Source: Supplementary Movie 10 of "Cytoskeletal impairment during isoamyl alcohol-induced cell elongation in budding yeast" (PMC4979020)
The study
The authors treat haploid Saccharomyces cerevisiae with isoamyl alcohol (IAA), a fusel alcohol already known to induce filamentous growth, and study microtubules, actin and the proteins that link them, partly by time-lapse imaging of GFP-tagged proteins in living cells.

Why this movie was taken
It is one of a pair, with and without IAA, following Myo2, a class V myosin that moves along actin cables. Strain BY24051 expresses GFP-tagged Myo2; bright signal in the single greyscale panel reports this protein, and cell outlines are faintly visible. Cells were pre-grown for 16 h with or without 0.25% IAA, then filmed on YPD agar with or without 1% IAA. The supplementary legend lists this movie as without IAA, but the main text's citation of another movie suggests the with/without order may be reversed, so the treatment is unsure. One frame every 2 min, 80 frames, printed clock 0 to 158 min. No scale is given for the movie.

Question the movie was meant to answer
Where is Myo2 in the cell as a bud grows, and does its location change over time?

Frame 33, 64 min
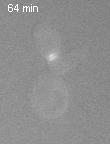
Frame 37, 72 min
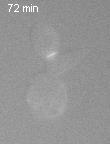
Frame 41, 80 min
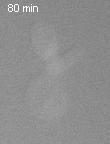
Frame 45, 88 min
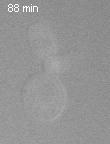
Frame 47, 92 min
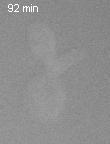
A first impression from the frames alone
Myo2 at the septum goes from a double line to a single line on the bud side. The frames show two parallel Myo2 strands at 64 to 66 min, blur at 68 min, then one sharp line at 70 to 72 min lying about where the bud-side strand was. It then breaks up from 74 min. Known biology predicts delivery to both septum faces, and separation factors are expressed asymmetrically in the daughter. My inference is that the mother stops delivering to her face several minutes before the daughter does. If so, Myo2 position would report mother-daughter asymmetry at the septum itself, before any nuclear Ace2 readout. Tilt or focus hiding one strand is the main rival.

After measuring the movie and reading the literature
Yeast motor Myo2 lingers on septum's bud side
In one dividing yeast cell the transport motor Myo2 formed two bands about a third of a micrometre apart at the division site, and the band nearer the mother faded over about 6–8 minutes while the band nearer the bud stayed visible for about 6–8 minutes more.

This is one division in one cell, in one focal plane. The decisive tests (z-stacks, a membrane marker, many cells, ace2 deletion) cannot be run here, and the only other Myo2 movie does not confirm which side persists.

As a yeast cell divides, the motor Myo2 carries vesicles to the neck, first to the closing ring and then to build wall between the two cells. Figure 6C prints this cell as +IAA, so the supplementary legend appears to have the pair reversed.

Myo2 appears as a thin line at 52-54 min, condenses to a bright bar at 58-60 min, then widens along the cell axis. From 62 to 68 min it is best described as two bands 3.1-3.7 pixels apart, roughly 0.36 um by eye from the figure's scale bar. They straddle the earlier bar. Only at 64 min is there a real valley; otherwise the second band is a shoulder. The mother-side band falls from parity at 64 min to about half at 66-68 and to the floor of the method by 72, when the bud-side band is as strong as at 64. The surviving line is faint at 78 and gone by 80 min.

Registered to three landmarks, the 70-72 min line matches the bud band and lies more than two pixels from the mother band. At 74-76 min the bud moves and the landmarks disagree.

Several measurements limit this. The two-band fit also calls the bars at 56 and 60 min double, though with closer spacing, and finds a 0.3 second component in the plain line at 52 min. Added noise sometimes flips the late fits. The bud band dips by a third at 68-70 min together with outline contrast, which suggests a focus change. So a half-strength mother band at 72 min is unlikely, but a quarter-strength one is not excluded.

The observation stands, as a gradual loss. The interpretation stands in part: earlier emptying of the mother's face is the likeliest reading of this cell, at about 0.55, with tilt or local focus next. The -IAA Myo2 movie has a two-peaked neck profile at 64 min and a single one later, too dim to assign a side. Cause is untested, and nothing here bears on Ace2. A faint Myo2 spot at the base of the slender cell rises at 74-76 min, after the band has gone, so its order does not show that the mother re-aimed first.

The paper plots neck Myo2 but mentions no bands. The nearest opened paper, PMC3582507, follows Myo2 at the neck and shows that polarity there is kept after ring closure by Gps1. What is left as new is the separate timing of the two faces, in one cell.

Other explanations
1. Tilt or local focus hides the mother strand (about 0.3). For: single plane; bud moves 1-2 px relative to mother by 74-76 min; signal and outline contrast dip together at 68-70 min. Against: sharpness recovers at 72 min and only the bud-side line returns; the final line is off-centre.
2. Two arcs of one tilted ring, one then lost (about 0.1). For: widefield imaging. Against: the split follows compaction and widens along the cell axis; the line before was narrow (sigma 1.6).
3. Compression, noise or over-fitting of a broad single bar (about 0.05). For: block edges near the line (x=48, y=56); the fit gives false pairs at 56 and 60 min. Against: wider spacing (3.1-3.7 px) over four consecutive frames and a visible valley at 64 min.
4. A cause compatible with the observation: the mother re-polarises earlier to a new site. For: a faint Myo2 spot at the base of the slender cell rises at 74-76 min (DoG about 12, noise 1.3; 4.8 at 72 min). Against: it rises after the mother strand has gone and its cell of origin is uncertain. Untested.

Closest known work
Nearest, opened: PMC3582507 (passages only, its figures not seen): time-lapse of Myo2-3Cherry with GFP-Fks1 at the neck in wild type and gps1 mutants; Gps1 maintains Rho1-dependent polarisation, including actin and myosin, at the neck after ring contraction, and active Cdc42 (Gic2-PBD) gathers next to the old site. Same: Myo2 retention at the division site after ring contraction. Left as new: separate timing of the two septum faces, mother first, in one cell.
PMC4951512 (opened): review; Myo2 and exocyst arrive about ring constriction, actin patches on mother and daughter sides of the neck, Eng1 cited as on the daughter side of the septum. No Myo2 side timing in passages read.
PMC5895073 (opened): Myo2 co-purifies with Inn1; no side timing in passages read.
PMC7409549, PMC9671497, PMC11433125, PMC7593642 (opened): nothing on side-specific Myo2 loss in passages matched (PMC7593642 no match).
PMC2756959 (abstract only): daughter-specific Ace2/Ash1 and longer daughter G1; related background.
Older non-open Myo2/Mlc1 papers could not be read, so absence in print is not established.

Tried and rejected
Drift as the cause of the bud-side position: field drifts, but corrected positions still match the bud strand at 70-72 min. Duplicated frames and saturation: rejected. Whole-frame focus loss: not the explanation at 72 min, though it may contribute at 68-70 min. Single-versus-double residual ratio as a decisive test: dropped because a plain line at 52 min scores 3.7 and the pair at 62-68 min only 1.2-3.3. My earlier statement that a quarter-strength mother strand would have been seen at 72-74 min is withdrawn: the 52-min line itself fits at 0.3. Bud6 movies as replicates: side not assignable. Ace2 link: no data here bear on it.

